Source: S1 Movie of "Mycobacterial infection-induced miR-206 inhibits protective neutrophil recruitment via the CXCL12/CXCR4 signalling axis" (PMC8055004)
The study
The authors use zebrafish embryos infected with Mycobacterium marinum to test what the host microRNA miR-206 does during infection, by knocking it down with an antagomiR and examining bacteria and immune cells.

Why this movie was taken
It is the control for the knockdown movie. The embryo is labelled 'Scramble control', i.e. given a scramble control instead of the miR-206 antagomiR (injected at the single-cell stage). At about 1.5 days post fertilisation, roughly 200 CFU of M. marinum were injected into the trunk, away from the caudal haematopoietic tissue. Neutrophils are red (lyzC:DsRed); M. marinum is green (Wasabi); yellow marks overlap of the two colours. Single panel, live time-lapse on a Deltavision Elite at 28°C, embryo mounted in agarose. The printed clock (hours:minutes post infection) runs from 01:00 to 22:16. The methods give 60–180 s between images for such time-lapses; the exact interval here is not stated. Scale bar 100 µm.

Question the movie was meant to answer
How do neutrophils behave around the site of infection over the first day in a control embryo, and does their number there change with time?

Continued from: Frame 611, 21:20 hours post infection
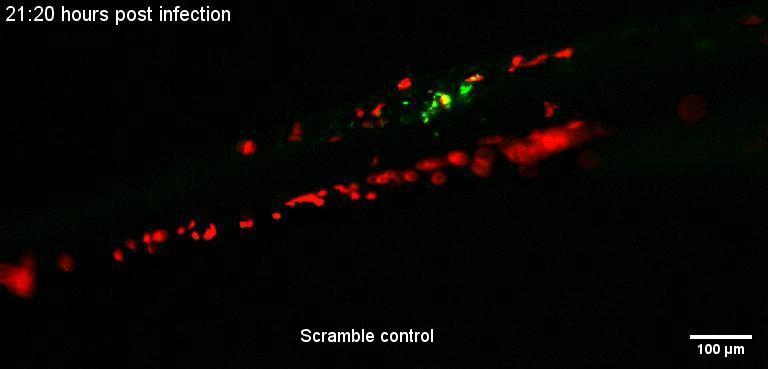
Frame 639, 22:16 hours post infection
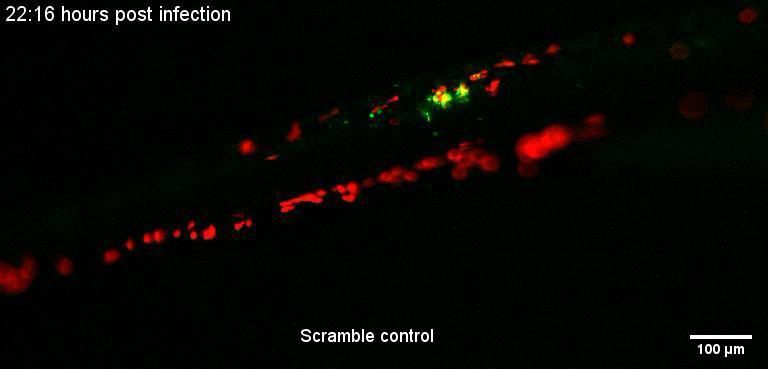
The ventral band appears to supply a neutrophil to the infection as contact builds again. The branched cell that seemed to exit at 21:20 is back at the band by 21:32. A cell, perhaps the same one, then separates by 21:48 and crawls dorsally and tailward, reshaping as it goes. By 22:12 it lies against the ventral edge of the headward Wasabi patch, about 95 µm on at roughly 4 µm/min. This is the best-supported recruitment path in the movie, though its guiding signals remain unseen.

At 22:16 DsRed newly overlaps that patch, probably because this cell has climbed onto it, and another covers the core's dorsal side. The neutrophil just headward of the bacteria at 22:16 is a different one, descended from the dorsal row since 22:08.

Farther tailward, a lone neutrophil leaves the tailward clusters near 21:20, runs about 270 µm away by 21:48 at roughly 10 µm/min, then turns back at about 7 µm/min, as expected of searching.

The renewed contact ends a lull: from about 20:20 to 22:08 less DsRed lay close to the core than at almost any earlier time. Bacteria persist without evident clearance, and the band remains well stocked. This control embryo therefore keeps neutrophils near the infection all day, but in a fluctuating and, by the end, thinner presence.

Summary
This embryo meets *M. marinum* with innate cells alone. Neutrophils from a ventral band, probably the haematopoietic tissue, and others already along the trunk search, touch the bacteria and move on. At 01:00 only a handful lay at the deposit. Recruitment built up by about 02:00 to 03:40, and attendance then fluctuated around a modest plateau. Close contact came in waves (about 05:00, 10:28, 12:20, 16:20 to 17:44 and again at 22:16) separated by spreading along the dorsal trunk (06:20, 15:04 to 15:24) and a long lull from 20:20 to about 22:08.

Traffic ran both ways. One neutrophil crossed from the deposit's ventral edge to the band between 11:16 and 11:28, and another probably left the focus near 18:24 and joined the band by 19:24. In the other direction, one left the band after 21:32 and reached the headward bacteria by 22:12. Changing local chemokines, unseen here, could drive this. The bacterial focus repeatedly dispersed and regrouped, with some Wasabi clusters moving slowly without clear DsRed, perhaps inside macrophages. Bacteria persisted without evident clearance, and the band stayed well stocked.

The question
The movie answers this partly. Control neutrophils are recruited early, then patrol, contact bacteria briefly and redistribute along the trunk. Along about 600 µm of trunk centred on the infection, separable neutrophils or small clumps rise from roughly 7 at 01:00 to 11 to 14 between about 05:40 and 14:40, then number about 10 to 11 from 16:00 to 18:30 and 7 to 10 after 19:00. Close to the bacteria they thin sharply near 15:00, recover by 17:00, and thin again after 20:20. The late fall is moderate, about a quarter to a third, and cells touching one another exaggerate it, because the total DsRed area falls less. Neutrophils are still present at 22:16. These are estimates from one embryo, with overlapping and out-of-focus cells. This movie alone cannot show what miR-206 does, nor separate infection from needle injury.

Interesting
1. Neutrophils contact bacteria in irregular waves and sometimes return to the band. Attractant release may be pulsed, with cells leaving alive. I am confident of the fluctuation, fairly confident of the 11:16 to 11:28 return and less of the later one. At zebrafish wounds, blocking Cxcl12–Cxcr4 increases reverse migration and losing Cxcr2 impairs it (PMC6684839). Photoconverting neutrophils at the infection and tracking them, with and without inhibition of either receptor, would test this here.

2. A compact double-labelled core persists as visiting neutrophils change, while DsRed-poor Wasabi clusters move slowly: one went about 80 µm at under 2 µm/min from 08:12 to 09:00. Macrophages may hold bacteria and neutrophil remains. Some mobile neutrophils also carry Wasabi, even well away from the focus (01:12 to 01:28, 04:08 to 05:04). Another zebrafish study saw neutrophils near *M. marinum* without evident phagocytosis (PMC5529371), so uptake needs proof. Confidence is moderate to low, because depth overlap could mimic it. A macrophage reporter, a cell-death marker and confocal stacks would help, as would macrophage depletion.

3. The ventral population looks fuller and brighter at 22:16 than at 01:00 despite recruitment. This could reflect normal development, infection-induced granulopoiesis or cells moving in. Neutrophils in the trunk brighten by a similar proportion, about 1.4 to 1.5-fold, so more DsRed per cell probably contributes and cell gain is uncertain. Counting cells and EdU labelling in uninfected, mock-injected and infected siblings would separate these.

